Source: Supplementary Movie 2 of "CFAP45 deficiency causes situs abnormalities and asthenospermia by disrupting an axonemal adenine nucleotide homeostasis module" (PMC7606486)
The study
The authors sequence people with suspected disorders of motile cilia, and use patient cells, knockout mice, planarians and biochemistry to ask what CFAP45, a protein of the axoneme (the microtubule core of cilia and flagella), does.

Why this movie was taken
It shows live human sperm from individual OP-28 II1, who carries two different nonsense mutations in CFAP45 (p.Gln241* and p.Arg303*), one on each copy of the gene. Supplementary Movie 1 is the matching film of sperm from a healthy control. This is high-speed transmitted-light video in a single panel, greyscale, with no fluorescent marker; sperm heads and flagella are visible. The other round or dark objects in the field are not identified by the paper. The methods say the video is shown at its original recording speed of 120 frames per second; the file has 256 frames. No clock or scale bar is printed, and the medium and temperature for this film are not clearly stated.

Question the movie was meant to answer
How do the flagella of these sperm beat, and how do the cells move?

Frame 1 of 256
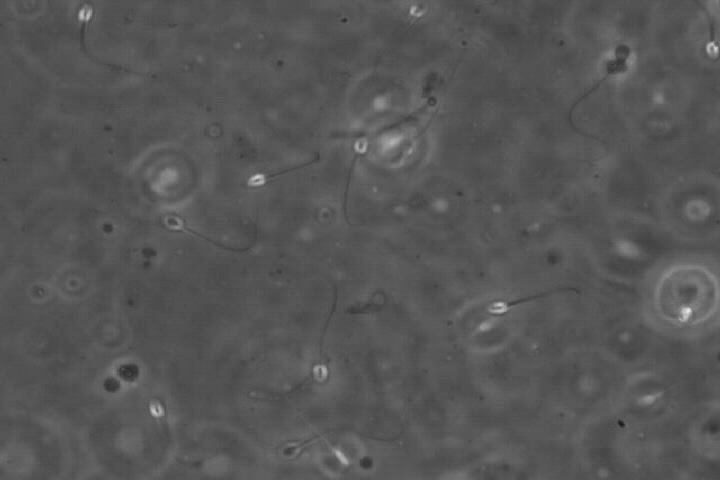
These are human sperm, each a head carrying the paternal DNA and a flagellum driven by an axoneme: nine doublet microtubules around a central pair. In normal sperm, dynein motors on the doublets burn ATP to slide neighbouring doublets past each other. Because the doublets are linked and anchored at the base, sliding becomes bending, and switching activity between opposite sides sends waves toward the tip that push the cell head-first. Cryo-EM of other axonemes places CFAP45 inside the B-tubule of the doublets, so it is not a motor but could affect doublet stability or how dyneins are regulated or fuelled. With a nonsense mutation in each gene copy, this man's sperm probably lack functional CFAP45; the movie tests whether their flagella can still beat and propel them.

The cells have assembled long flagella: about ten heads, pointing in various directions, carry slender tails many head-lengths long, so loss of CFAP45 has not blocked axoneme building here. Most visible tails are nearly straight or hold one shallow curve, and the sperm left of centre has a straight shaft with a sharply hooked end, although distal tails leaving the focal plane may hide further bends. A single instant cannot separate a beating flagellum from a stiff or still one.

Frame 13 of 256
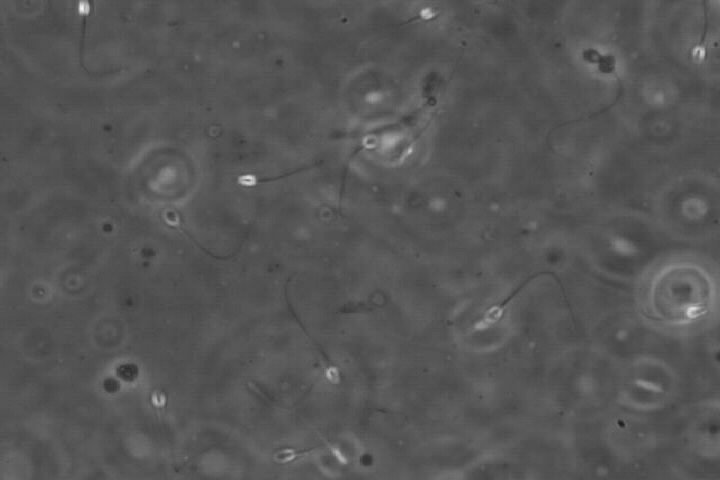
These flagella are alive and actively beating: within about a tenth of a second, bends form near the head and travel toward the tip. In the lower-central sperm, a bend arises close to the head and runs most of the way along the tail, swinging the flagellum from one side to the other. The sharp hook on the sperm left of centre was not a fixed deformity; that tail bends further, then straightens. Without functional CFAP45, therefore, the axonemes here still have working dyneins, an ATP supply and enough side-to-side switching to propagate a wave.

Several heads alternate between broad and narrow, bright profiles, so these cells probably roll about their long axis as they beat, which suggests a partly three-dimensional waveform. Head movement is slight, mostly half a head length or less, and mixes side-to-side yaw with any forward progress. This interval, no more than about one beat, is too short to judge beat frequency or swimming efficiency.

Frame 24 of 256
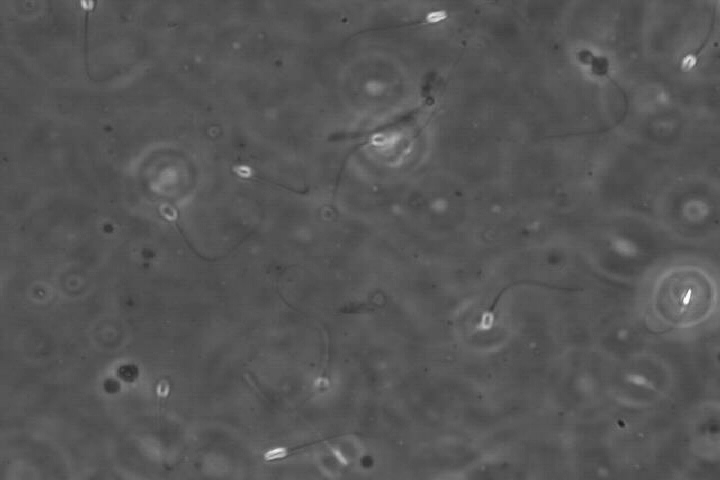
Bend initiation is repeating: dyneins near the base start new waves as older ones leave through the tip. In the sperm left of centre, a bend forms beside the head, sharpens and reaches the distal shaft within about 0.08 s, recreating the hook. Its neighbour to the left sends one bend out of view, then grows another toward the same side, nearly regaining its starting shape after 0.09 s. That suggests a beat near 11 Hz for this cell if this is one full cycle; rolling could disguise opposite bends as same-side ones. The lower-central sperm carries an S-shape, so opposite curvatures coexist along its axoneme.

The beat also produces thrust. The top, bottom and far-right sperm advance head-first by roughly half a head length, while the sperm left of centre mainly moves sideways. Losing CFAP45 evidently does not abolish rhythm or propulsion, but a subtler defect needs longer tracks and the control.

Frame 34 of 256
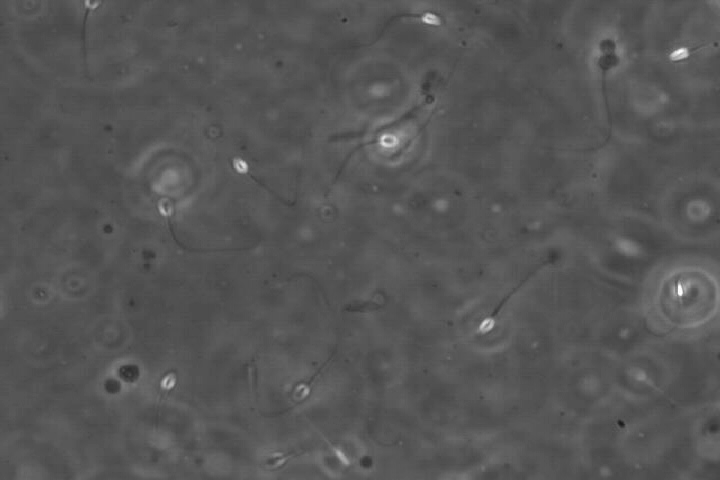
The axonemal oscillator is keeping time: each time a bend exits the tip, basal dyneins have already launched the next. In the sperm left of centre, the hook leaves the tip, the shaft straightens, and a new bend forms near the head and sharpens at mid-tail, but after 0.083 s it has not yet travelled as far out as the old one had. Its full cycle is therefore nearer 0.09–0.1 s, or 10–11 Hz. Its neighbour runs slightly behind, its new bend not yet as far along as before. Both repeat curvature toward the same side with little visible reverse bend, so their beats look asymmetric; uneven dynein activity on the two sides could cause this, though rolling could mimic it.

Much of the force turns heads rather than advancing them. The far-right sperm swings markedly, and the right-centre head wobbles yet ends within half a head length of where it began. The upper-central sperm slips back slightly, so its earlier "advance" was at least partly beat oscillation. A contribution from CFAP45 loss cannot be judged without the control.

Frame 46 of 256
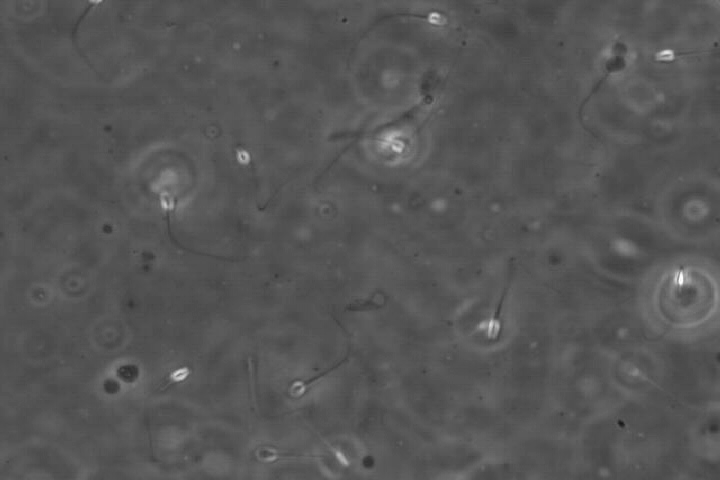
The axonemes complete roughly another beat, and different cells turn the same oscillator into different amounts of travel. In the sperm left of centre, the hook runs off the tip, the shaft straightens, and a bend born at the head sharpens and reaches mid-tail. It is just about back at its earlier stage after 0.1 s, which fits a rate close to 10 Hz; its neighbour keeps much the same pace.

Curvature again recurs on one side in both, but one-sidedness is not universal. The dark-headed sperm at upper right swings its tail from one side to the other and reverses its main curve, so dynein activity can probably still switch sides without functional CFAP45. In the right-centre sperm, a bend passes from neck to tip in about 0.07 s, yet the head mostly pivots, turning by about 30°. The bright-headed upper-right sperm advances by nearly a head length while turning the other way. The sperm left of centre gains a little over half a length and its neighbour a little less than half, and the first of these also turns by about 20°.

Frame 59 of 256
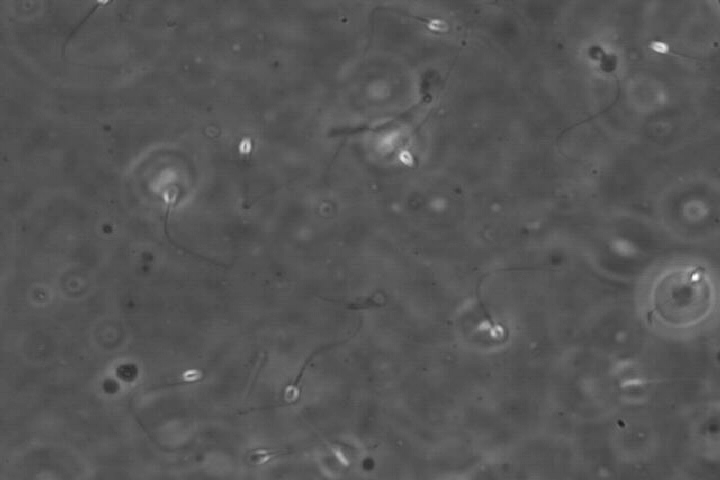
Each axoneme here keeps its own rhythm and starts a new basal bend about once every 0.1 s. In the sperm left of centre, the hook leaves the tip, the shaft straightens by 0.03 s, and a bend born at the head travels down to restore the hook by 0.11 s, which fits 9–10 Hz. Its left neighbour takes slightly longer over this beat, about 9 Hz.

At near-matched phase, the sperm left of centre sits over half a head length further forward, evidence of real net thrust rather than wobble. The central sperm moves most of a head length out of its halo, while the right-centre cell bends its tail strongly and mostly turns.

That turning is adding up. Half a second into the film, the sperm left of centre and the bright upper-right one have each swung their heading through roughly 80–90°, bead by bead with their same-side bends, and the right-centre cell has turned by more than 50° in the opposite sense. These cells are probably following curved paths rather than pivoting at random.

The dark-headed sperm reverses its main bend, and the lower-central one starts an opposite bend near the head while the older one lies distally. Side-switching therefore persists in these two, although rolling could contribute. The dark bodies turn with the tail, so at least part of them may be attached material.

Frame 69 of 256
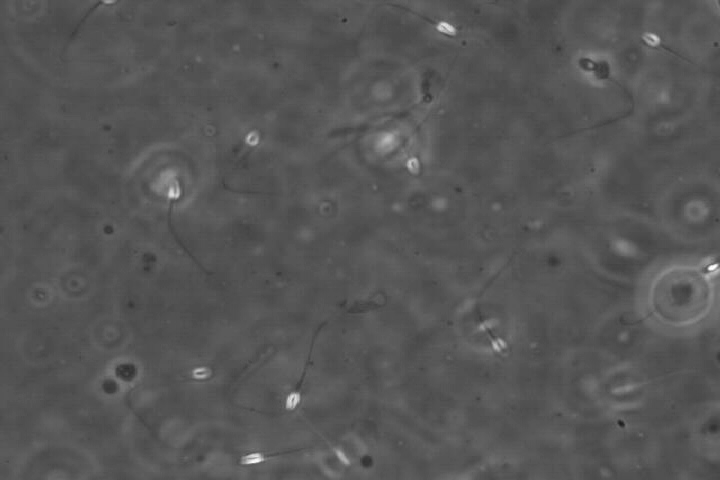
The axonemes run through most of another cycle, and this time more of the bending becomes forward travel. In the right-centre sperm, the main bend runs down the tail, the flagellum straightens, and the head moves almost a head length forward while a new bend forms at the neck. Part of this step is probably within-beat oscillation, because the path averaged over the beat advances by only about a third of a length.

The far-right sperm also advances about one head length, carrying its head past the rim of the round body as its distal tail whips on the opposite side. Probably it is sliding over or under that body. The lower-left, top and bright upper-right cells each gain roughly half a head length.

The sperm left of centre sheds its hook and rebuilds it from a new proximal bend within 0.083 s, still near 10 Hz, while the bottom and lower-central heads change from broad to narrow, bright profiles, consistent with continued rolling. Basic propulsion therefore persists despite the CFAP45 mutations.

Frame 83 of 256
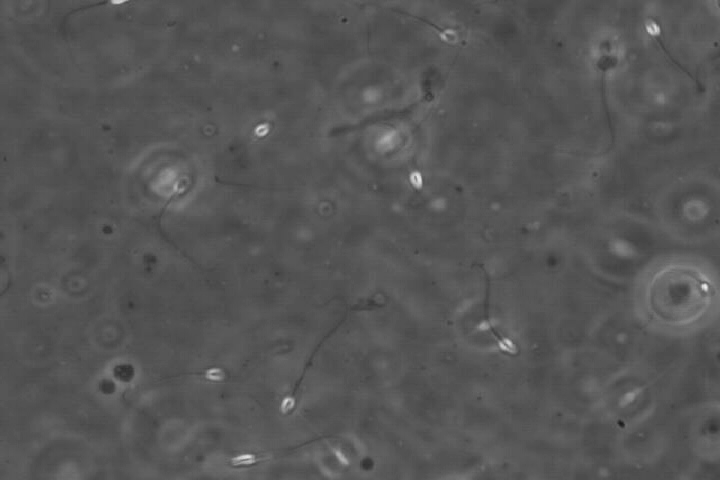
Each axoneme keeps a steady pace and still launches every bend from the base. The sperm left of centre sheds its hook, straightens, grows a new proximal bend and has its hook again within about 0.1 s, and its left neighbour regains its starting shape in about the same time. Both therefore go on beating near 10 Hz, with cycles differing by only about a hundredth of a second.

The lower-central sperm gives the clearest view of side-switching. Opposite bends form an S and move tipward together, leaving the shaft nearly straight, as expected if dyneins on opposing sides act in turn along the axoneme.

Thrust accumulates: the sperm left of centre gains most of a head length, and the central and lower-left cells advance similarly. The central sperm and the bright upper-right one keep turning the same way as they go. The far-right head, which had passed the round body's rim, turns back and now lies within its outline, so it must be above or below that body. The dark-headed cell mostly turns, perhaps loaded by attached material.

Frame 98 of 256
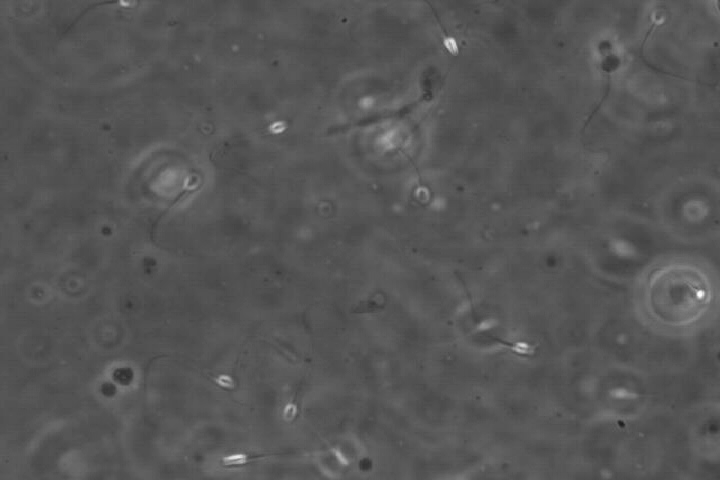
Wave propagation now accounts for real displacement in several cells. In the lower-central sperm, a pronounced mid-tail bend moves tipward at 0.07–0.1 s as the shaft below it straightens, so the axoneme relays dynein-driven bending well beyond its base. Its distal tail also clears the nearby debris, so the cell is probably not tethered there, yet the head gains only about half its length.

The central, right-centre and left-of-centre sperm each move roughly one head length. The last takes about 0.115 s over this beat, slightly longer than its usual 0.1 s, while its left neighbour repeats its shape in about 0.09–0.1 s; normal beat-to-beat variation covers differences this small. If the heads are about 5 µm long, typical for human sperm, the fastest are moving at roughly 40 µm/s, though within-beat swing inflates that.

The top sperm advances just over half a head length as it turns. The dark-headed cell again reverses its main curve but stays in place, so its motor activity is not becoming travel, perhaps because of attached load.

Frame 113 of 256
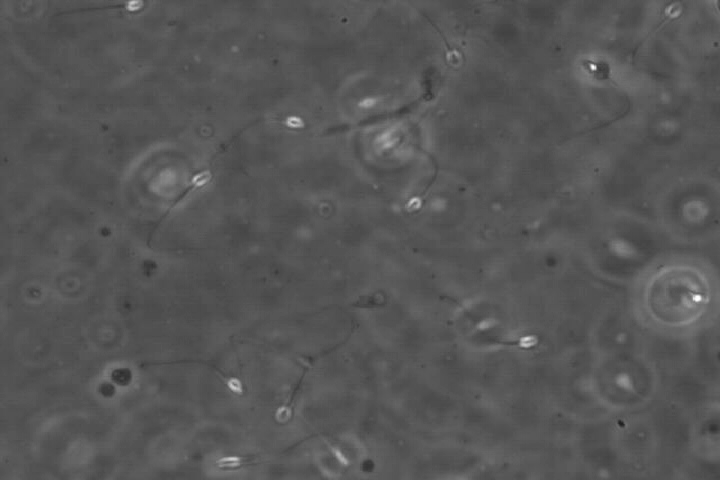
The sperm left of centre shows how much ground one dynein-driven wave gains. Its proximal bend sharpens to a right angle at mid-tail, runs tipward and fades as the shaft straightens, and a new bend reaches nearly the same stage by 0.125 s. The cycle takes about 0.1 s. At near-matched phase the head gains half to two-thirds of its length per beat, or about 30 µm/s if heads are 5 µm long. My 40 µm/s was probably inflated by within-beat swing.

The gain does not carry this cell far, because it has now turned through nearly half a circle since the start, as has the bright upper-right sperm, which advances nearly one head length here as its tail swings across. The central sperm couples bending with rolling: its head goes from broad to narrow and back while the tail straightens and bends again toward the same side. This supports a three-dimensional beat and makes apparent one-sidedness harder to interpret.

The dark-headed cell reverses its main curve again, about 0.4 s after its tail last curved this way, so its rhythm is far slower than its neighbours'. Its attached-looking bodies swing around and it mostly turns. The lower-central tail sweeps widely into an S with little head travel.

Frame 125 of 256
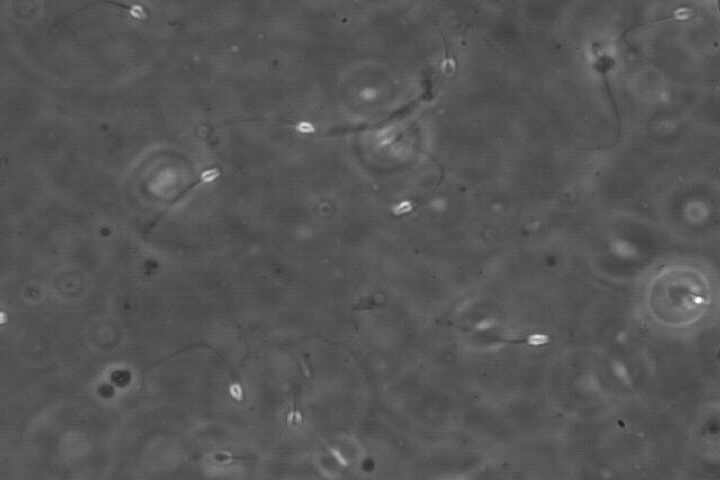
The sperm left of centre shows that a beat does not drive the head forward evenly. While the new bend grows and sharpens at mid-tail, the head only swings sideways; it then gains most of a head length in the last 0.05 s, as the hook runs toward the tip and the shaft straightens. Drag from the tipward-moving bend probably supplies this push, with within-beat recoil contributing.

The central sperm and the left neighbour nearly recover their starting shapes in 0.1 s, while the lower-left cell does so in about 0.083 s (12 Hz), yet advances only about half a head length. Beat rate alone therefore does not set progress. The central head alternates between broad and narrow profiles and ends turned by about 30° to one side, perhaps because same-side bending steers it.

The dark-headed cell takes the whole 0.1 s to move one bend from mid-tail to distal tail, without reversing it this time. That slower wave fits extra load, though an axonemal defect could also slow it.

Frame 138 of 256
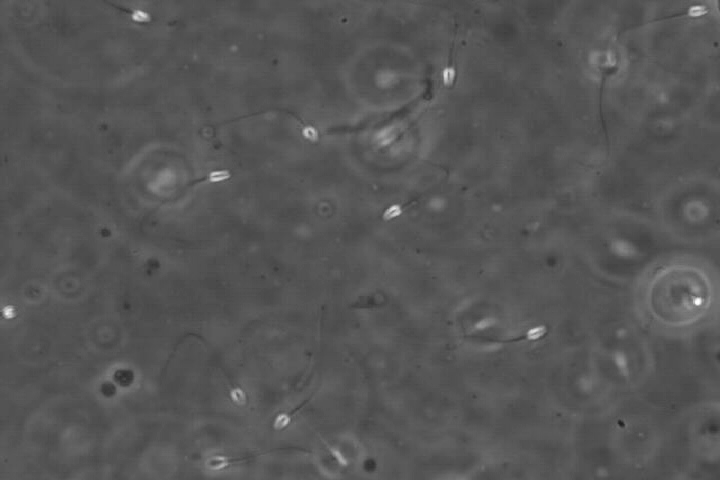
The sperm left of centre repeats the uneven push of its last beat. A bend sharpens at mid-tail while the head stalls and even slips back slightly, then the head advances as the hook runs off the tip. The tail is nearly straight again after about 0.09 s, with a new proximal bend following, so dynein activity is still cycling at 10–11 Hz. The lower-left cell matches that pace but gains only about a quarter of a head length, whereas the bright upper-right sperm gains nearly a full one as its bend moves tipward.

Heads of the left neighbour and upper-central cell go from narrow to broad to narrow about once per beat. A flat head would do this by rolling half a turn or by rocking back and forth, and this view cannot separate the two.

The dark-headed cell's bend fades toward the tip without a clear replacement, supporting a slower rhythm. The far-right head, or its glint, hardly moves within the round body, which weakens my reading of free passage; it may be stuck or pointing along the viewing axis.

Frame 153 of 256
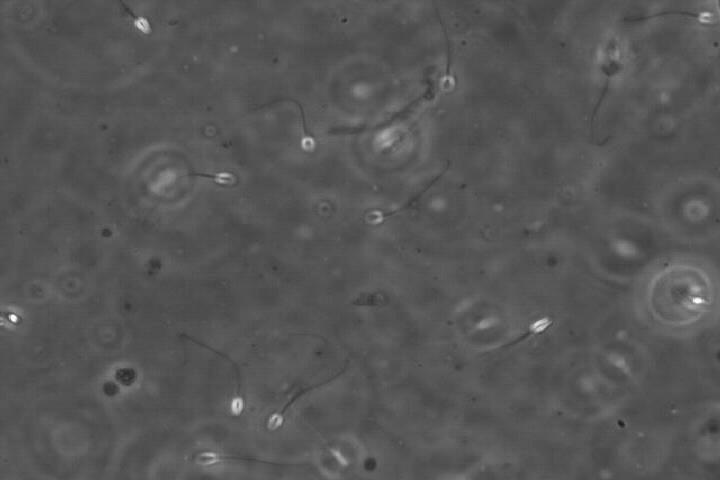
Dynein-driven bends keep passing tipward, and two cells now share a beat of about 0.1 s. In the sperm left of centre, the proximal bend sharpens into a distal hook by 0.06 s while the head mostly swings sideways. The head then advances about half its length as the hook leaves and the shaft straightens, a third beat with that uneven push; a new bend is already near a right angle at the end.

The central sperm turns its beat into more travel. It bends its tail to a right angle at mid-flagellum, passes the bend to the tip, and straightens, ending about one head length ahead, although part of this is within-beat swing. Its head rolls or rocks from narrow to broad and back as the bend travels.

The lower-central tail sweeps just as widely, but its head gains less than half a length, so bend size alone does not set progress. The dark-headed cell needs the whole 0.125 s to move a bend into a hook at its tip, again consistent with a slower, perhaps loaded, beat.

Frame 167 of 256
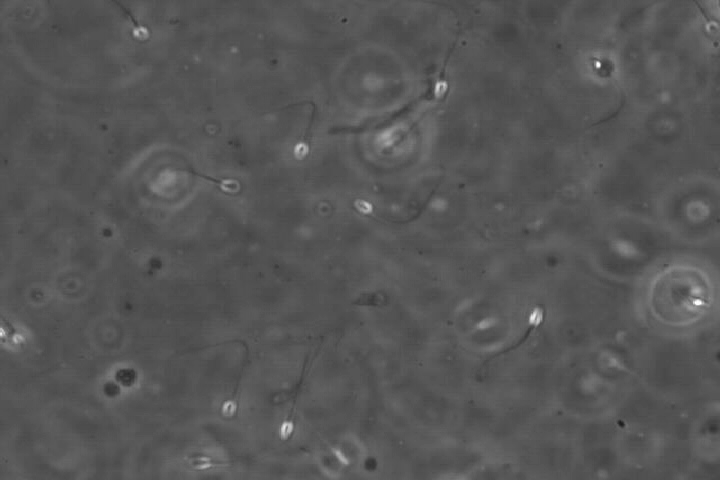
The central sperm gives the best view yet of a beat leaving the plane. Its bend runs from mid-tail toward the tip, then much of the flagellum fades from focus at about 0.06 s, just as the head shows its narrow, bright profile. The tail returns nearly straight and a new bend grows to the same side by 0.1 s, while the head gains nearly its own length. This supports rolling with a three-dimensional waveform, though tilting could contribute.

In the lower-central sperm, dynein-driven bending passes cleanly along the axoneme: a bend sharpens to a right angle, moves into the distal tail and leaves a straight shaft within about 0.1 s. The sperm left of centre again completes roughly one cycle and gains over half a head length.

Elsewhere, thrust carries cells round curves. The bright upper-right head moves about two-thirds of its length while turning by about 30°, and the right-centre head moves over half its length while turning by about 15° the other way. The dark-headed cell only swings around its attached-looking body without leaving. The far-right head stays put again, so it is more likely stuck than passing.

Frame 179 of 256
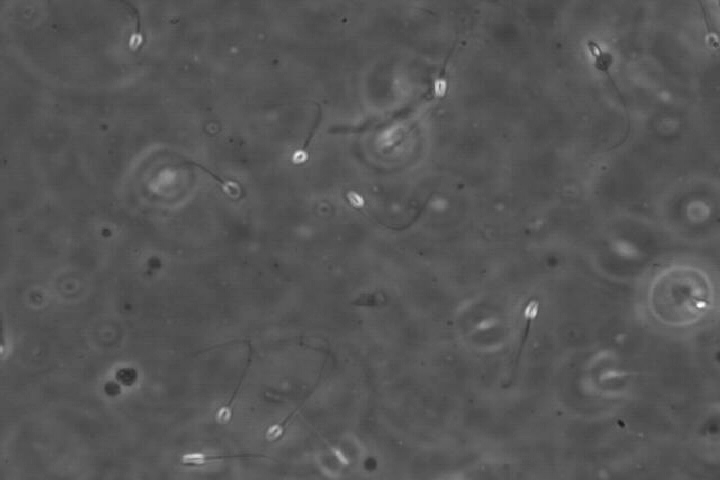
The central sperm now shows that its out-of-plane motion recurs with the beat. Its bend moves tipward and the tail again drops out of focus while the head is narrow and bright, about 0.09 s after the last time. The flagellum then reappears straight and grows a new bend to the same side by 0.1 s, as the head gains just over half its length. That periodicity favours a three-dimensional beat with coupled rolling or rocking over a one-off tilt.

The sperm left of centre completes another cycle of about 0.1 s. Its head advances while the hook runs off, then slips back slightly as dyneins build the new proximal bend. The right-centre head likewise stalls during bending and moves forward only as its tail straightens.

The upper-right "dark-headed" cell was misnamed: as it turns, a pale, narrow head emerges ahead of a dark body at the neck. This is probably attached debris or retained cytoplasm, so load could explain its slow beat.

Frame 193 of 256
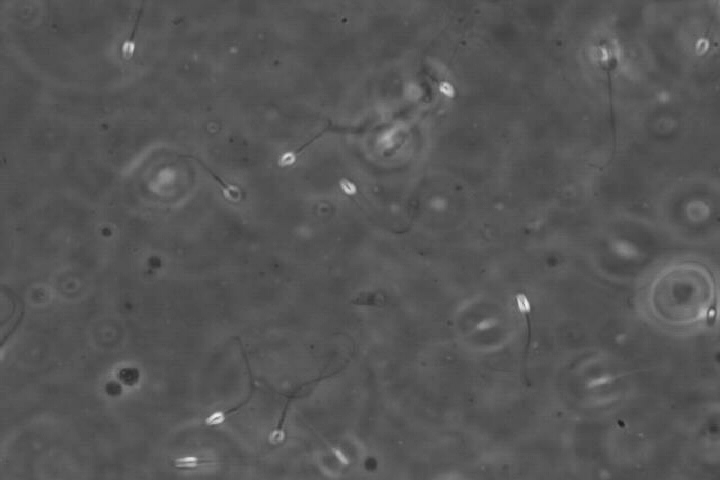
The central sperm's out-of-plane motion now recurs a third time, about 0.1 s after the last: its head turns narrow and bright and its tail fades as the bend moves tipward, then the shaft returns straight and bends to the same side. The bottom sperm also leaves and regains focus on about this timescale, so beat-coupled rolling or rocking is not peculiar to one cell.

In the lower-central sperm, dyneins launch an opposite bend near the head while the older one still curls the distal tail. This clear reversal again argues that side-switching persists, yet the head makes little net progress. The right-centre flagellum bends sharply, passes the bend tipward and straightens within 0.1 s, but half a head length of travel comes with a marked turn.

The far-right head, which I thought was more likely stuck, has moved to the round body's rim, so it was not permanently held there. The loaded upper-right cell is still moving one bend to its tip.

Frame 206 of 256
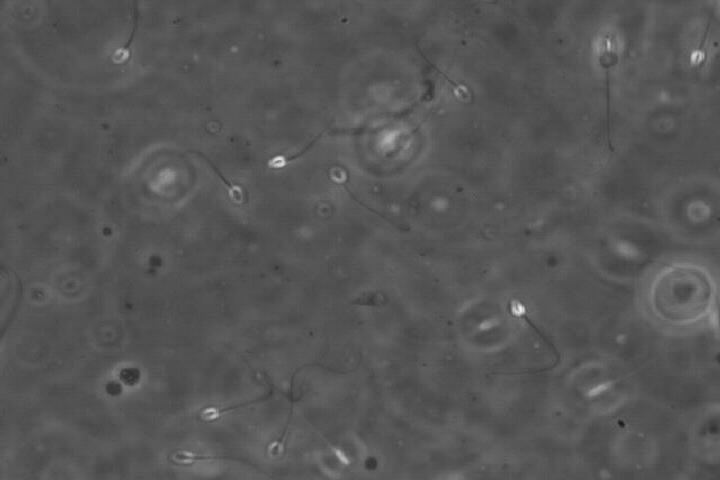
The central sperm's dyneins repeat their cycle without changing pace. Its bend leaves the tip, the shaft straightens, and a new bend forms at the neck, sharpens at mid-tail and runs off, leaving the shaft straight again after about 0.09 s (11 Hz). The head turns broad, then narrow and bright as the tail fades, then broad again: a fourth link between beating and rolling or rocking. It ends nearly one head length ahead.

The upper-central cell also gains nearly a head length, drawing its tail clear of the debris. The right-centre flagellum instead spends the interval building a deep hook while its head pivots and slips back slightly, the same uneven push seen before.

In the loaded upper-right cell, the old bend has finally left the tip, yet the head barely moves. The rounded body at its neck looks attached, probably retained cytoplasm, but the slow beat could also be intrinsic. The far-right sperm slides past the round body's rim and its head leaves the field, so it was not stuck.

